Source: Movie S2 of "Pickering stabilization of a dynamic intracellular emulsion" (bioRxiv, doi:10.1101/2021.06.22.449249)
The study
The authors use live imaging, reconstitution with purified proteins and modelling to ask what controls the dynamics of P granules, condensates without membranes in the C. elegans germline. Two P granule proteins are central: PGL-3 and the intrinsically disordered protein MEG-3.

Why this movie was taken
It is part of the single-molecule tracking of MEG-3 in P granules in vivo; a companion movie does the same for PGL-3. The strain (EGD364) expresses MEG-3::Halo, labelled with two dyes. Heavy labelling with JF549 (magenta) shows the P granule; sparse labelling with JF646 (green) shows single MEG-3 molecules. Left panel: magenta and green merged. Right panel: green only. Images are single planes. The total time given is 13 s; the printed clock runs from 00:00:00:00 to 00:00:12:58, and its last field is probably a video frame count, not hundredths of a second. The interval between images is not clearly stated, nor is the exact developmental stage. Scale bar 1 µm.

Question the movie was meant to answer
How do individual MEG-3 molecules behave over time in a P granule?

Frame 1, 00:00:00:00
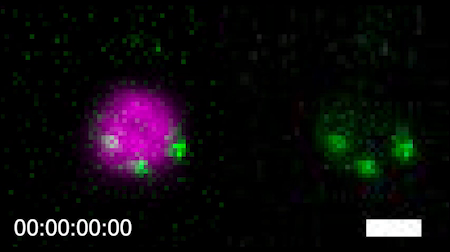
A P granule is a condensate of RNA and protein in the germline cytoplasm, held together by weak interactions rather than a membrane. In earlier work, PGL-3 forms a liquid core whose molecules rearrange readily, while MEG-3 assembles into small, slowly exchanging clusters that sit on the core's surface and help stabilise it. Fluorescence recovery reports only population averages, so here MEG-3::Halo molecules are followed one by one. A mobile molecule should wander through the granule or leave it, whereas one locked into a cluster should hold its place relative to its neighbours.

At the start, one roughly round granule, about 1.5–2 µm across, is rich in MEG-3, as the dense JF549 label shows. Three JF646 spots mark sparsely labelled MEG-3: two at the granule's edge and one a little inside it. Each is about as wide as optical blur allows, so a spot could hold one molecule or a few close together. Their peripheral positions fit surface binding, but three spots cannot establish it, and the inner one could lie on the surface above or below mid-plane. The JF549 signal fills the disc instead of outlining a rim; blur probably hides any shell of small clusters. One frame says nothing yet about mobility.

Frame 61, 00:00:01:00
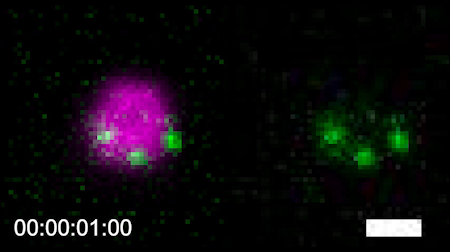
The labelled MEG-3 molecules stay bound to the granule and hold their places on it. Between these two exposures the whole granule shifts by roughly 0.2 µm, and all three JF646 spots go with it in nearly the same direction. The distances between spots change by no more than about 0.06 µm, less than one image pixel. The shared shift is therefore movement of the granule through the cytoplasm, or of the embryo or stage, and says little about MEG-3 mobility.

Molecules diffusing independently in a fluid would be expected to change their spacing. Holding formation instead suggests that each MEG-3 is anchored, probably within a cluster adsorbed to the PGL-3 core, and that the granule did not noticeably rotate. The image updates only once over this clock second, so any faster excursion and return would be missed. One step of three spots is also too little to rule out slow movement or exchange.

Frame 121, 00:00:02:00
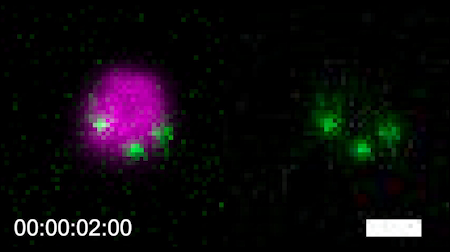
The three MEG-3 molecules remain on the granule, but they no longer fit a perfectly rigid pattern, and the third, at the outer edge opposite the inner spot, departs from it most. The granule drifts again, by about 0.2 µm, carrying all three along. The third molecule ends about 0.14 µm closer to the middle one, which falls from about 0.72 to 0.58 µm away, and about 0.1 µm closer to the far one. The other two separate slightly, by about 0.08 µm. These are one to two image pixels, and the third spot is now dimmer and more spread out, so its centre is less certain.

A small movement of its anchoring cluster along the PGL-3 surface could explain this. So could a slight tilt of the granule, carrying the molecule out of the focal plane and making it look both fainter and nearer the centre. Neither can be excluded in a single plane. The molecule has not clearly left or crossed the granule, so slow, confined motion still fits better than free mixing. With one image update again, faster movements remain unseen.

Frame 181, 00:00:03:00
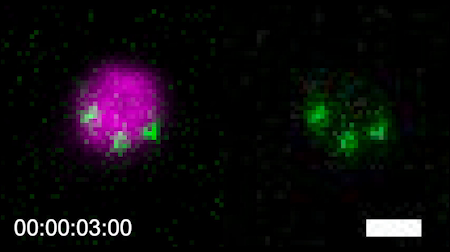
The three MEG-3 molecules keep their spacing while their pattern appears to turn slightly, as expected if they are anchored to one granule that is both drifting and rotating. The granule shifts by roughly 0.15 µm, while the spots move about 0.2–0.3 µm. After subtracting the granule's drift, the spots all appear displaced in the same rotational sense, by about 7°, yet their separations change by no more than about 0.06 µm.

These residual displacements are only one or two pixels, and the evenly filled JF549 disc offers no landmark to confirm a turn. Clusters sliding together along the PGL-3 surface could look the same, though rotation explains it more simply. The previously dim third molecule is compact again, while the middle one has faded. Such alternation probably reflects focus or dye fluctuation rather than unbinding. The third molecule's earlier inward step has neither continued nor reversed: it is still about 0.6 µm from the middle one. A localisation error from one dim image is therefore a poorer explanation, while a lasting tilt of the granule or a small shift of the cluster remains possible.

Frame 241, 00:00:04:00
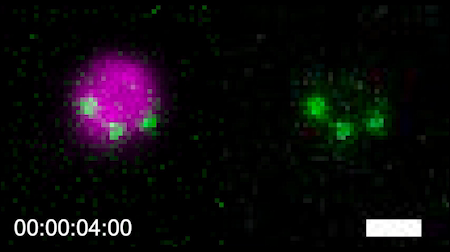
The three MEG-3 molecules stay anchored while the granule carries them through the cytoplasm. Granule and spots all shift by about 0.2 µm in nearly the same direction, and the separations between spots change by no more than about 0.09 µm, roughly one image pixel. The line joining the two outer molecules keeps its angle, so the slight turn of the last step stopped but did not reverse. A real small rotation of the granule that has been held explains this better than localisation error, which should not repeat.

The middle molecule, faint a second ago, is compact again in its expected place, which supports focus or dye fluctuation over unbinding. For scale, even slow diffusion at 0.01 µm²/s would move each molecule independently by about 0.2 µm in a second, if the clock shows real time. Repeated failure to see such scatter makes free mixing less likely and fits MEG-3 held in slowly exchanging clusters, though the clusters themselves are not resolved.

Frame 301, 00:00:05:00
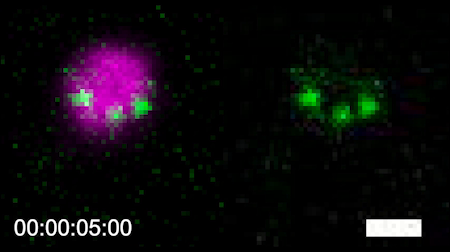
The three MEG-3 molecules stay on the granule, but the middle one and its nearer outer neighbour draw closer together. The granule drifts again by about 0.2–0.25 µm, taking all three with it, and the outer pair close by about 0.05 µm, to about 1.1 µm. The line joining them swings back by about 6°, so a small wobble of the granule is again plausible, though the shift is only about one or two image pixels.

Rotation within the focal plane cannot explain everything, because the middle molecule ends about 0.13 µm closer to one outer neighbour while barely changing its distance from the other. That pair began about 0.78 µm apart and is now about 0.5 µm apart, a narrowing several image pixels wide and built up over several exposures, so noise alone is an unlikely cause. A tilt of the granule, which foreshortens the view of anchored molecules, or slow movement of a cluster along the PGL-3 surface could account for it. Such motion is still slow and confined compared with free mixing, and no labelled molecule visibly leaves the granule.

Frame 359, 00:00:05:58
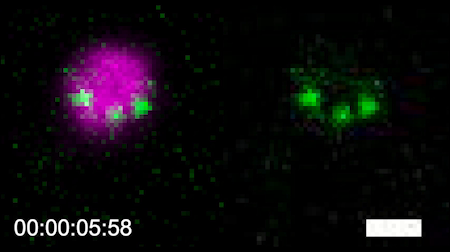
No new MEG-3 behaviour can be read from this interval, because the same exposure is still being shown. The granule and all three MEG-3 molecules keep exactly the same positions and brightness, and even the random background specks are unchanged, which would not happen in a fresh image of living cytoplasm. This stillness therefore must not be counted as extra evidence that MEG-3 is anchored. That case rests on the separate exposures, about one per clock second, in which the molecules kept their order and most of their spacing while the granule drifted.

The narrowing between the middle molecule and its nearer neighbour also remains unresolved. If a cluster has really moved along the PGL-3 surface, or the granule has tilted and stayed tilted, the next exposure should show the pair still close; if the last position was poorly measured, they may return to their earlier distance.

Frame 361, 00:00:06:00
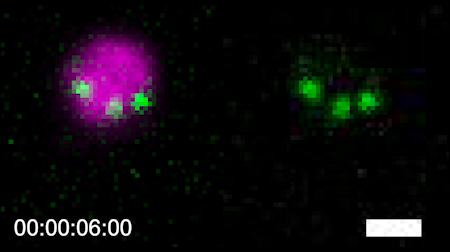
The three MEG-3 molecules keep their arrangement as the granule drifts about 0.15–0.2 µm, again as expected for anchored molecules. This is a new exposure, so it counts as evidence, and the shift represents about one clock second since the last image update. All three separations hold to within about 0.02 µm, well below one image pixel. The molecules move by graded amounts, from about 0.17 µm at one edge to 0.10 µm at the other, which a turn of roughly 3° would explain, though localisation error could too.

The middle molecule is slightly brighter but has not returned to its earlier place, staying about 0.5 µm from its nearer neighbour. That makes localisation error from a dim spot less likely. Its cluster, or its neighbour's, may have shifted on the PGL-3 surface and then held, but a lasting tilt of the granule would look the same, so this repeat cannot separate these two.

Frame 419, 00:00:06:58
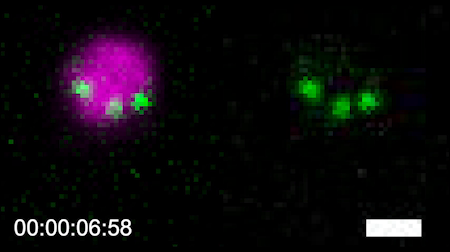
The granule and its three MEG-3 molecules give no new information here, because this is still the exposure first shown at 00:00:06:00. Every spot and even the random background specks are identical, so this stillness says nothing about how firmly MEG-3 is held. The evidence for anchoring remains the seven separate exposures so far, in which the same three molecules stayed on the granule and kept their order while it drifted. Their spacing was not fully rigid: the outer pair closed from about 1.25 to 1.1 µm, and the middle molecule and its nearer neighbour from about 0.78 to 0.5 µm.

Whether a cluster slid slowly along the PGL-3 surface or the granule tilted stays open. Movement within the roughly one clock second between exposures is unsampled, so brief excursions by MEG-3, or an exchange that restored the same pattern, cannot be ruled out.

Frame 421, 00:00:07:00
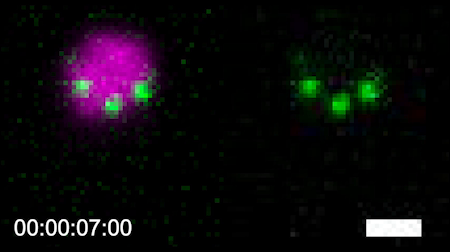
The three MEG-3 molecules keep nearly the same formation on the granule in this eighth exposure, but the pattern appears to turn. The granule drifts by only about 0.1 µm, whereas one outer molecule moves about 0.2 µm and the other two about 0.05 µm. The outer pair stay about 1.1 µm apart, to within roughly 0.02 µm, while the line joining them swings by about 7°. A small rotation of the granule carrying anchored molecules explains this best.

Rotation in the focal plane does not explain everything, because the middle molecule ends about 0.08–0.1 µm farther from its nearer neighbour, roughly one image pixel. Localisation error, tilt or slight cluster movement on the PGL-3 surface could each produce this. A step back outwards fits confined jiggling or a partly reversed tilt better than steady sliding, but the reversal is incomplete: the two are still almost 0.2 µm closer than at the start. No tracked molecule visibly leaves.

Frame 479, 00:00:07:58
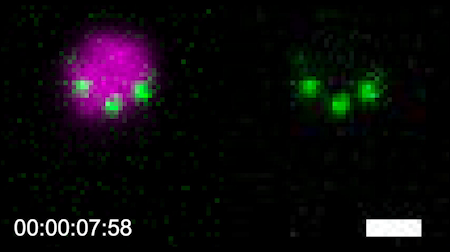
The granule and its three MEG-3 molecules show no new behaviour here, because this is still the exposure first shown at 00:00:07:00: every spot and background speck is unchanged. The stillness adds nothing to the case for anchoring, and the last small turn of the pattern and the middle molecule's outward shift still await a fresh image.

The eight separate exposures so far do set a rough lower limit on residence. None of the three spots has been lost over about seven clock seconds, so if the clock is real time and each spot is the same molecule throughout, MEG-3 stays bound for at least several seconds. That fits the slow exchange known from earlier work, but cannot say how much longer binding lasts. No spot has bleached in a single step either, so whether each is one molecule or a few in the same cluster remains unknown.

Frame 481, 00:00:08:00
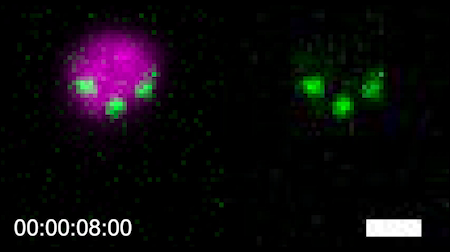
The MEG-3 molecules remain bound to the granule in this ninth exposure, and two of them keep formation while one outer molecule is less well defined. The granule drifts by only about 0.05–0.07 µm. The middle molecule and its neighbour at one edge move with it, keeping their separation to within about 0.02 µm. The molecule at the opposite edge shifts about 0.1 µm and ends roughly 0.03–0.07 µm farther from the middle one, less than one image pixel.

That outer molecule is also dimmer and drawn out along the granule's rim. Part of the elongation is a weak JF646 signal 0.3–0.4 µm further along the rim, which is brighter here but was already faintly present beside this molecule in several earlier exposures. A second, dimmer MEG-3 anchored nearby would explain such recurrence. The dimming itself could come from tilt out of focus, photon noise or loss of one dye from a spot holding several, though similar fading has reversed before. The excursion remains small and on the granule, so confined motion still fits better than free mixing.

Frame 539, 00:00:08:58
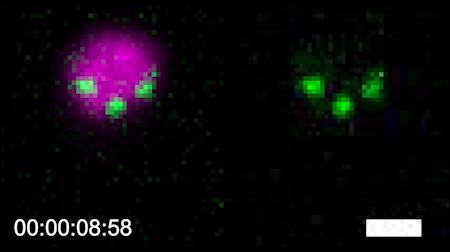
The granule and its three MEG-3 molecules show no new behaviour, because this is still the exposure first shown at 00:00:08:00, with every spot and background speck unchanged. The outer molecule's marked dimming is therefore a single observation, although the weak signal beside it along the rim had appeared in earlier exposures too.

The next fresh exposure can narrow the explanations. If that molecule is bright and compact again, a brief tilt, photon noise or a short-lived jiggle of its cluster on the PGL-3 surface would be favoured. A lasting drop in brightness would instead fit loss of one dye from a spot holding several, or a cluster that has settled out of focus. A weak rim signal that keeps its distance from the main spot would favour a second anchored MEG-3. Complete loss could mean either bleaching or MEG-3 unbinding, which one sparse dye cannot tell apart.

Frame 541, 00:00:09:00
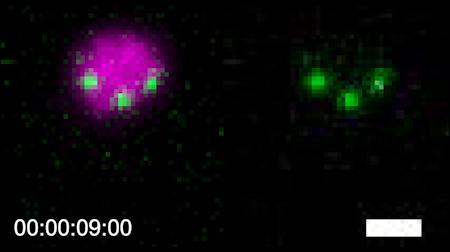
The three MEG-3 molecules stay on the granule and hold formation in this tenth exposure, as expected if each is anchored. Granule and molecules drift together by roughly 0.1–0.17 µm. Their separations change by only about 0.03–0.05 µm, less than one image pixel, and the line joining the outer pair keeps its angle, so no further turn is evident.

The outer molecule seen spread along the rim is still dim and elongated in this fresh image, although its brightest part is somewhat more concentrated. Persistence makes photon noise or a momentary jiggle a less complete explanation. A cluster tilted partly out of focus, loss of one dye from a spot holding several, or two labelled MEG-3 molecules lying close together on the surface could each contribute. The other two spots also look slightly fainter, so part of the dimming may be shared and need not reflect unbinding. None of the three molecules visibly leaves or crosses the granule.

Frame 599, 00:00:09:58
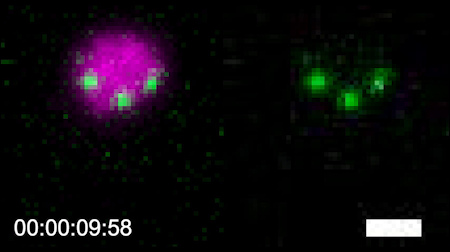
The granule and its three MEG-3 molecules show nothing new, because this is still the exposure first shown at 00:00:09:00, with every spot and background speck unchanged. The evidence remains ten separate exposures, with all three spots still bound after about nine clock seconds.

The outer molecule's dim, elongated shape has therefore been seen in two independent images. If two labelled MEG-3 molecules lie side by side there, later exposures should keep showing a drawn-out spot along the rim, or two peaks. A tilted cluster could instead regain a compact shape as the granule turns. Very faint JF646 signal also lies on the rim near the opposite outer molecule, about 0.5 µm from it. It has appeared at nearly the same place in nine of the ten exposures so far and has travelled with the granule, so background noise is an unlikely cause. It is probably another bound MEG-3 lying out of focus, or several only weakly in view, rather than new binding.

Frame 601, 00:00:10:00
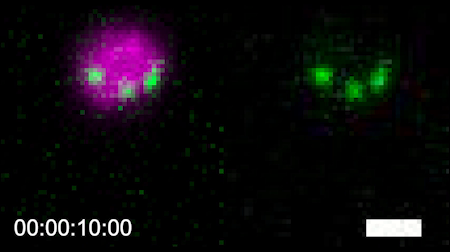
The three MEG-3 molecules stay bound in this eleventh exposure, but their formation tightens slightly while the granule drifts by only about 0.1 µm. The middle molecule moves about 0.2 µm, the outer two less, and all three separations shorten by roughly 0.04–0.11 µm, about one image pixel. A granule tilting out of the focal plane would foreshorten the spacing between anchored molecules in this way. Small cluster movements along the PGL-3 surface or localisation error remain possible, since the middle spot is now dimmer and less compact.

The outer molecule is still drawn out along the rim, now in a third fresh image, but it has brightened, so permanent loss of one dye is a less likely cause of its earlier dimming. Its persistent shape makes two labelled MEG-3 molecules side by side more plausible, though two peaks are not resolved. The faint rim signal beside the opposite outer molecule, which recurred through most earlier exposures, has dropped to background. The same tilt could have carried it out of focus, and bleaching or unbinding would look the same.

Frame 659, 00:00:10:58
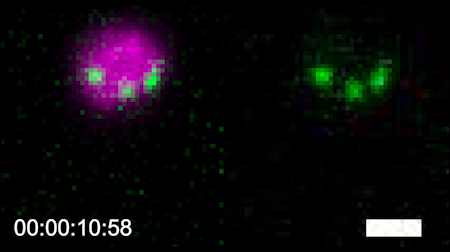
The granule and its three MEG-3 molecules show nothing new, because this is still the exposure first shown at 00:00:10:00, with every spot and background speck unchanged. The count stays at eleven separate exposures, all with three spots bound, so the lower limit on residence is now about ten clock seconds, if the clock is real time and each spot is the same molecule throughout.

The latest tightening of the formation rests on one image. If the granule tilted, anchored molecules could regain their wider spacing together as it tilts back. If clusters really moved along the PGL-3 surface, individual separations should instead change independently of one another. One separation has already changed by more than an image pixel and stayed changed: since 00:00:02:00 the middle molecule and its nearer neighbour have been about 0.5–0.65 µm apart, against 0.72–0.78 µm before. Slow movement of a cluster could do this, but so could a lasting tilt, and a single plane cannot tell them apart.

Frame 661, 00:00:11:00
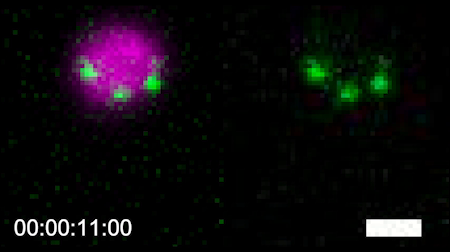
The three MEG-3 molecules stay bound in this twelfth exposure, and their formation widens again, undoing the tightening seen one exposure earlier. The outer pair go from about 1.06 to 1.2 µm apart, wider than in recent exposures and close to their starting distance, and the middle molecule ends about 0.1 µm farther from one neighbour. A granule tilting back would restore the spacing of anchored molecules like this, though localisation error could contribute. The line joining the outer pair also turns by roughly 6–7°, so another small wobble is plausible while the granule itself drifts by only about 0.05 µm. Lasting movement of the outer clusters along the PGL-3 surface is less likely.

The drawn-out outer molecule is now compact, with weak signal still trailing along the rim roughly 0.3–0.4 µm away. That compaction fits refocusing, whereas the trailing signal could be a second, dimmer MEG-3. If two sources had been blended before, the spot's apparent centre, and part of the widening, could shift without any molecule moving.

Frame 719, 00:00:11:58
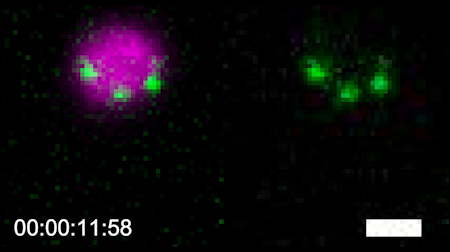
The granule and its three MEG-3 molecules show nothing new, because this is still the exposure first shown at 00:00:11:00, with every spot and background speck unchanged. The count stays at twelve separate exposures, so the lower limit on residence is about eleven clock seconds, with the same provisos about the clock and the identity of each spot.

The longer record is more telling than any single step. Since 00:00:05:00 the outer pair have stayed about 1.06–1.21 µm apart, whereas free diffusion at even 0.01 µm²/s would typically carry each molecule about 0.5 µm in that time. Confinement, probably within clusters on the PGL-3 surface, fits much better.

The weak signal trailing along the rim beside one outer molecule stands out more clearly here than before, but it is not new: weaker signal has lain in nearly the same place in every exposure since 00:00:03:00. Recurrence at a roughly fixed distance favours a second, anchored MEG-3 there.

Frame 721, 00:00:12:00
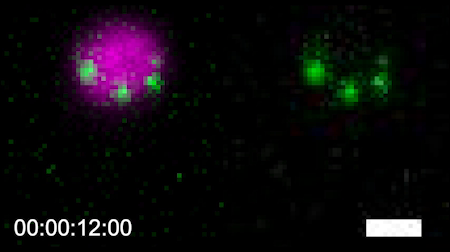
The three MEG-3 molecules stay bound and hold formation in this thirteenth exposure, as expected for molecules anchored to the granule. The granule barely drifts this time, by less than about 0.1 µm, and each spot moves by about 0.05 µm or less. Their separations change by no more than roughly 0.05 µm, below one image pixel, and the outer pair are still about 1.2 µm apart. The lower limit on residence rises to about twelve clock seconds, with the same provisos.

The weak signal along the rim beside one outer molecule recurs at nearly the same distance, roughly 0.35–0.4 µm, now with a clearer gap between them. Together with its fainter appearances since 00:00:03:00, this favours a second, dimmer MEG-3 anchored nearby, though weak signal cannot show whether it is one molecule or part of the same cluster. The main outer molecule has dimmed and broken up again, probably through focus or dye fluctuation, since earlier fading there reversed; it has not visibly left.

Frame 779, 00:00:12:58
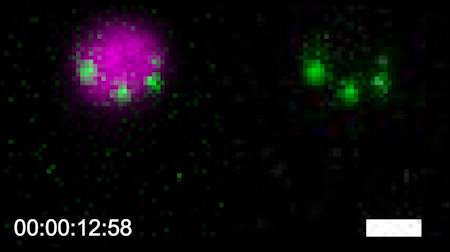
The granule and its three MEG-3 molecules show nothing new, because this is still the exposure first shown at 00:00:12:00, with every spot and background speck unchanged. The possible fourth, dimmer MEG-3 beside one outer molecule is clearest in the last two exposures, after fainter signal in the same place since 00:00:03:00.

Across thirteen separate exposures, the granule drifted and probably wobbled, yet no tracked MEG-3 visibly left, crossed it or traded places with a neighbour. The outer pair stayed about 1.06–1.25 µm apart, while the middle molecule and its nearer neighbour went from about 0.78 to 0.6 µm, so MEG-3 behaves as a confined component that shifts slowly at most, for at least twelve seconds if the clock is real time. This single plane shows only that the molecules lie near the edge, not that they sit on the surface. In other work, MEG-3 clusters on PGL-3 condensates lower their surface tension and keep them from coarsening (PMC8758715); lasting attachment would suit that role, though three spots on one granule cannot test it.

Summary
A P granule combines a fluid PGL-3 core with MEG-3, which earlier work places in small, gel-like clusters on its surface (PMC8238508). Here one granule, about 1.5 µm across, carries three bright MEG-3::Halo molecules (or very small groups), all at or near its edge. From 00:00:00:00 to 00:00:05:00 the granule travels about 1 µm through its surroundings, then drifts more slowly, for a net shift of roughly 1.3 µm by the last exposure (00:00:12:00). Throughout, the MEG-3 molecules travel with it and keep their order. The outer pair begin about 1.25 µm apart, come as close as about 1.06 µm (00:00:10:00) and are about 1.2 µm apart at the end. The middle molecule and its nearer neighbour close from about 0.78 µm to 0.5 µm by 00:00:05:00 and end about 0.6 µm apart, so one change lasts. Tilt of the granule or slow movement of clusters could produce it. Brightness fluctuates, but no tracked molecule visibly leaves. Weaker signal recurs at two further places on the rim. Only 13 exposures are independent.

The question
Individual MEG-3 molecules stay bound and confined, moving with the granule instead of mixing through it. The evidence is the preserved order and nearly preserved spacing in the fresh exposures, for example 00:00:00:00, 00:00:05:00, 00:00:07:00, 00:00:10:00 and 00:00:12:00; the :58 frames repeat earlier exposures. Relative to the granule, each molecule typically shifts only 0.05–0.09 µm between exposures, part of it localisation error, which suggests independent diffusion no faster than roughly 0.002 µm²/s if the clock is real time. In the companion movie, a PGL-3 spot shifts about 0.5 µm relative to its granule in about one second, and spots vanish and reappear within the 13 s.

The movie answers partly: clearly for these three spots over about 12 s, but not for MEG-3 generally. Faster molecules could blur into background, cluster binding is inferred, and one plane cannot prove surface location. The PGL-3 comparison is one granule per protein, with different frame intervals.

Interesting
1. The granule moves most of its own diameter without obvious rolling; the line between the outer molecules swings back and forth over about 15° and ends within about 5° of its starting angle. Viscous cytoplasm, tethering or whole-sample drift could explain this. Absence of large in-plane rotation is fairly certain, the cause is not. Tracking neighbouring granules and a fixed landmark in 3D would test it.

2. The MEG-3 molecules nearly hold positions relative to one another, but one pair ends about 0.2 µm closer than it began. They may belong to a connected, solid-like shell seen at a changing tilt, or to separate clusters that diffuse slowly on a viscous core. Confinement is well supported, the mechanism is a guess. Longer 3D tracking of many pairs could test whether nearby molecules move together.

3. Weak JF646 signal recurs at two rim sites and travels with the granule: about 0.35–0.4 µm from one outer molecule, from 00:00:03:00 and clearest at 00:00:11:00 and 00:00:12:00, and about 0.5 µm from the other, in most exposures until 00:00:09:00. These are probably further bound MEG-3, dim or out of focus. JF549 bleed-through is less likely, because JF549 fills the granule while the weak signal is strongest at the rim. That the signals are real is fairly certain, their nature is not. A 3D stack and a JF549-only control would test this.

